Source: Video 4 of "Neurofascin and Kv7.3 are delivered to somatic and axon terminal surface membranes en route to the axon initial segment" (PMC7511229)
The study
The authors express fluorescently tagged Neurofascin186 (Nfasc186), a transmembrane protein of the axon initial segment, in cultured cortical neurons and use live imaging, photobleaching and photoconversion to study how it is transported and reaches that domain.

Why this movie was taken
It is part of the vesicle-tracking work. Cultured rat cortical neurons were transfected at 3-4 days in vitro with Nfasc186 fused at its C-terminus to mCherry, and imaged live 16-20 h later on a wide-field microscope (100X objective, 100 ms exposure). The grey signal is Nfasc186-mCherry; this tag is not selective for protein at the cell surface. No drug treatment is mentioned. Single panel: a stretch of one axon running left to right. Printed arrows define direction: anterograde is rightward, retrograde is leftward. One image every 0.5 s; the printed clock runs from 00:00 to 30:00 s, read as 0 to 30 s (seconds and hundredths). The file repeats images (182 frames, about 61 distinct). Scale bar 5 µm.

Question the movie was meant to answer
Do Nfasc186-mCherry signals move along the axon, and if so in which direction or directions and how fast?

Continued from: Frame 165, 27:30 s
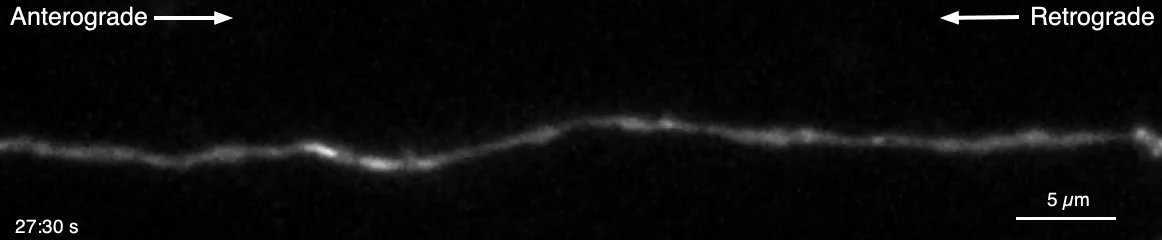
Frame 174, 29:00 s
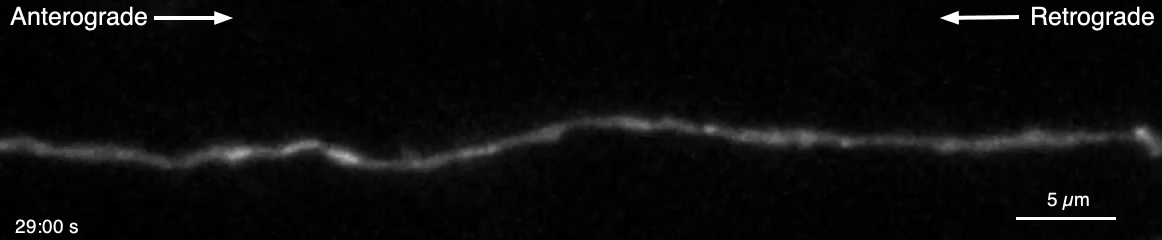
The axon now sends cargo back from the rise, supporting the suspicion that opposed carriers were overlapping there. An Nfasc186-mCherry spot leaves the rise's proximal side and moves toward the soma in three successive intervals, first near 3.5 µm/s and then 2-2.5 µm/s. Dynein-driven transport is likely, so the bright signal near the rise at 27.5 s probably contained this returning cargo.

A bright signal builds up between the rise and the dip at 28-28.5 s, where the outgoing rear packet and the second long return carrier both arrive. By 29 s an elongated part separates about 2 µm toward the rise, probably that return carrier after a pause, while the rest stays. The front cargo leaves the dip at up to 5 µm/s, slows to about 2 µm/s by 28.5 s, then becomes weak and spread.

Beyond the crest, the spot that turned back halts at 28 s and then goes outward again, about 2.3 µm by 29 s, as a carrier with competing motors might. The weak spot beyond the swelling stays where it was. Farther out, a small spot drifts about 1.5 µm toward the soma over 1 s. The swelling's signal persists.

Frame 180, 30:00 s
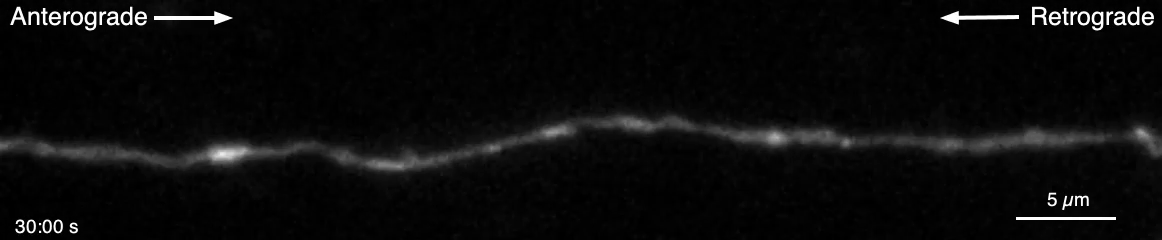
The axon ends the movie still carrying Nfasc186-mCherry both ways. The long return signal on the rise moves back toward the soma, its rear edge retreating about 1.5 µm and then 2 µm (3-4 µm/s), and joins the returning spot ahead, which has almost stalled. The compact, brighter signal at 30 s is best explained by a trailing carrier catching a paused one; fusion need not be invoked.

The cargo between rise and dip, stalled earlier, restarts outward near 2.7 µm/s and slows to about 2 µm/s in the dip, again a slow site. A spot climbing toward the crest quickens to over 4 µm/s. The spot beyond the crest that had turned twice runs on at 2.5-4 µm/s into the swelling, brightening it. Farther out, a small spot holds still.

The earliest outgoing packet covered about 50 µm at a mean of 3.7 µm/s. The two long return carriers probably covered about 53 µm at 4.1 µm/s and 42 µm at 3.2 µm/s, pauses included. Such runs argue for motor-driven vesicles in both directions, probably by kinesins and dynein. They do not show where Nfasc186 enters the membrane.

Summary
The neuron makes Nfasc186 in its soma and appears to send it along the axon in vesicles, probably carried outward by kinesins and back by dynein on microtubules. Continuous Nfasc186-mCherry signal lines the axon throughout, probably combining surface membrane with unresolved carriers. From 0 to 13.5 s one packet runs outward along nearly the whole stretch, with a brief halt at 3-3.5 s, and others follow, pausing and restarting. Early returns are short or doubtful (3-4, 7-8, 9-10 and 12-13 s). At 14 s a long return carrier leaves the distal end and can probably be followed to the proximal end by 27 s. A second sets out at 16.5-17 s and is past the dip and rise by 30 s. Both meet outgoing carriers, at 17.5, 19, 20.5-22 and 25 s, and each time signals separate on the original courses. Near the proximal end, a stalled carrier restarts by 25 s, catches the packet ahead and probably overtakes it by 26.5 s. Traffic continues both ways to 30 s, with no net flux measured.

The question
Yes: discrete Nfasc186-mCherry signals move in both directions. The plainest anterograde run covers about 50 µm in 13.5 s, a mean of 3.7 µm/s. The two plainest retrograde runs cover about 53 µm in 13 s (4.1 µm/s) and 42 µm in 13 s (3.2 µm/s, including slow passages at the swelling, crest and dip). Moving signals mostly cover 2-5 µm/s in either direction, with slower drifts and full pauses. These were measured along the axon; where signals merge, identity is inferred, and 0.5 s sampling blurs short steps. One axon cannot give population speeds or the ratio of directions. Motors and membrane insertion are not shown.

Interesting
1. Carriers repeatedly slow or pause at the dip, crest and swelling, in both directions, though some cross the dip without stopping. Curvature, microtubule ends or crowding could interrupt motors there. I am fairly sure these sites recur, unsure why. Co-imaging microtubules, EB3 and mitochondria, with kymographs from many axons, would test this.

2. The two main return carriers are about 2 µm long, while most outgoing spots are about 1 µm, and each kind keeps its length and direction through the encounters. This makes passing, on separate microtubule tracks, much likelier than rebound, and suggests that returning protein may travel in larger or tubular endosomes, or in groups. Some returning spots are compact and some outgoing packets long, so the rule is not strict. I am fairly confident of passing, less of the carrier type. Two-colour imaging with endosome markers, and photoconverting one carrier, would test both.

3. A compact spot beyond the crest goes outward to 26.5 s, back about 2 µm by 28 s, then outward again into the swelling by 30 s. It is alone there, so one vesicle probably carries competing kinesin and dynein. My confidence is moderate. Sparse photoconversion with faster imaging would confirm its identity; acute motor inhibition would then test motor competition.

